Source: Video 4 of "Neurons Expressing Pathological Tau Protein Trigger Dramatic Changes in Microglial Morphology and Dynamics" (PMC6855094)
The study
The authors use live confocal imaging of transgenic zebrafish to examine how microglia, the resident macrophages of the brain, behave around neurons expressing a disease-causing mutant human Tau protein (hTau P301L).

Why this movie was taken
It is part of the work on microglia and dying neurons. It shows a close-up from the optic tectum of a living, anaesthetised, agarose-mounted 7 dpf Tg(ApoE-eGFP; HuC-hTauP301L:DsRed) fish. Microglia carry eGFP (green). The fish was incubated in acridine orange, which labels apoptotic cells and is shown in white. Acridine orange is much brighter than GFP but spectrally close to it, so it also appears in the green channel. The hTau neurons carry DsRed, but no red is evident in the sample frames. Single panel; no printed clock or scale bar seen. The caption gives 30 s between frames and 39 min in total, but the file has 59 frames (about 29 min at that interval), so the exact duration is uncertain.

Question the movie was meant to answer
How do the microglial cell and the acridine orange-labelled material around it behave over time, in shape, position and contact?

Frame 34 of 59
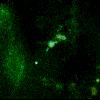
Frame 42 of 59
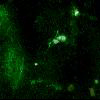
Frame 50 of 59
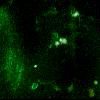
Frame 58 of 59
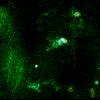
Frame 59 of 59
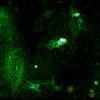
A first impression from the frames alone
Two arms of the loaded microglia nearly enclose an unlabelled space, then collapse into a small ring. In frames 52-55 the far-side process arches out, bends back and, with the trailing-side mesh, borders a dark region with no acridine orange core. By frame 57 the arch is gone and a compact, bright eGFP ring sits at the trailing end; it is no longer distinct in frame 58. The notes describe a curling branch and a ring separately and do not consider that one may lead to the other. Inference: the cell may embrace an acridine orange-negative neuron (living, or exposing phosphatidylserine before it takes up dye) and abort, or it may make a large macropinocytic or phagocytic cup that closes on fluid. Either would matter in a Tau model, where removal of living neurons is a concern. Crossing processes at different depths could look the same.

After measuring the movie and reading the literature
Microglia curls around unlabelled space, then withdraws
In one cell, a microglia already full of dead-neuron material briefly curls a process part-way around a dim, roughly cell-sized space and withdraws it; a small bright ring then appears at a different place on the cell, and no link between the two is shown.

The tests that would decide the biology cannot be run here: there is no depth information, no neuronal or phosphatidylserine label, and no separate DsRed channel for the space. What follows concerns one event in one cell.

Late in the movie a microglia already carrying acridine orange- and DsRed-positive remnants sends out a new process. It appears as a sheet in frame 50, becomes an arm, and in frames 54-55 is a hooked arch over a dim patch about 6 um across, opposite the cell's trailing mesh. The arch is well above background, and drift or repeated frames do not explain it. The patch has no visible acridine orange or DsRed core, but in frames 54-55 it is slightly brighter than empty tissue.

The stronger half of the claim is not shown. Closure was not detected by a basin measure that does find the visible loop in Video 7, although a cruder ring detector did fire on the frame-54 space. The frame-57 ring lies about 10 um away on mesh already present for several frames, and when it brightens the arch region loses nothing. Over frames 54-57 as a whole, however, arch signal falls and trailing signal rises, so a slow link is not excluded. The ring is a two-pixel lumen with a weak corner, and similar lumens lie nearby in frames 58-59.

Of four other movies looked at, one gives a close parallel: in Video 7 a loaded microglia holds a closed loop round a DsRed-negative space at 3-9 min that is open by 12 min, with no DsRed seen to enter it. Looser loops occur in Video 3 and in the one wild-type movie, so the geometry is not peculiar to Tau fish. Rates could not be compared.

The best account is a cup-like or exploratory process that is withdrawn, with the trailing mesh condensing separately. In the nearest paper opened, zebrafish brain microglia abandon 40% of their phagocytic cups, around dying neurons. What remains new is only that no label is visible in the space. An aborted embrace of a living neuron would matter, since living tau-bearing neurons can be eaten in mouse culture, but nothing here favours it over scanning, and overlap in depth is equally open.

The paper neither describes nor plots the event: Fig. 3 jumps from 29 to 39 min, and Supplementary Fig. 2 shows the Video 7 loop without comment. The Video 7 loop, checked in the original stacks, is the useful residue.

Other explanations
1. Attempted embrace of an unlabelled neuron (living or early phosphatidylserine-exposing), then abort: about 12%. For: size about 6 um; 1 closed, reopening loop round a DsRed-negative space in Video 7; P301S-tau neurons can expose phosphatidylserine while alive in mouse culture. Against: no neuronal or phosphatidylserine label, and lack of DsRed does not identify a living cell.
2. Macropinocytic or phagocytic cup closing on fluid to give the frame-57 ring: about 5%. For: ring follows within two frames; net arch loss and trailing gain over 54-57. Against: different position, no closure detected, no arch loss at the step when the ring brightens, trailing signal stays high, similar lumens in 58-59.
3. Overlap of processes at different depths: about 13%. For: Methods do not say whether Video 4 is a slice or a projection. It cannot be tested in this 2D movie.
4. Compression artefact. Rejected for the arch as a whole (several frames, well above background). Not excluded for the 2-px ring lumen. The cyan tint follows brightness: B/G rises from 0.26 at G 60-80 to 0.58 at G 150-200 in frame 57, and 0.25 to 0.57 in frame 58. That makes it no evidence for new acridine orange cargo, though it does not exclude some.

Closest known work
Nearest: PMC9674339 (Moller et al. 2022, passages opened). Zebrafish brain microglia make about 10 phagocytic contacts an hour; almost 60% close and 40% are prematurely aborted. Same: a cup-like process that forms and is released over a minute or more. Different: labelled dying neurons, 3 dpf, no Tau. It cites Mazaheri et al. 2014 for aborted efferocytosis (not opened). Left as new: only the absence of visible label in the space, in a Tau larva, in one cell here and one in Video 7.
PMC4553390 (Morsch et al. 2015, passages opened): bulbous protrusions tipped with phagocytic cups on ablated spinal neurons; similar geometry, dying target.
PMC6161320 (Brelstaff et al. 2018, passages opened): living tau-inclusion neurons expose phosphatidylserine and are engulfed; mouse co-culture and fixed brain, no released embrace in the passages read.
PMC8528424 and PMC10319744 (abstract openings only): microglial phagocytosis of living neurons in tau settings.

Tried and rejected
A circular ring detector did not pick out the frame-57 ring at its threshold in green but did fire once on the frame-54 arch space, at (52,40) (contrast 22.5), which speaks for near-enclosure; it also fired about 50 times elsewhere, many on bright edges, so it carries little weight. A radial closure search on Video 7 separated frames poorly: 1.0 in frames 1-4, 0.92 in 5, 0.79-0.88 in 6-8. A thresholded hole counter and a basin counter gave wild-type and Tau loop rates that are not comparable, because masks took 27-65% of the field and brightness differs; the basin counter in fact gave more loops in wild type. No rate comparison is claimed. The smoothed basin measure blurs a 2-px lumen, so it was repeated on raw luma, where the ring leaks at a corner. DsRed gain or loss in the Video 7 cell was judged by eye, not measured. Searches for macropinocytosis in zebrafish microglia, bulbous endings and released embraces found no direct match, which is weak evidence of absence.

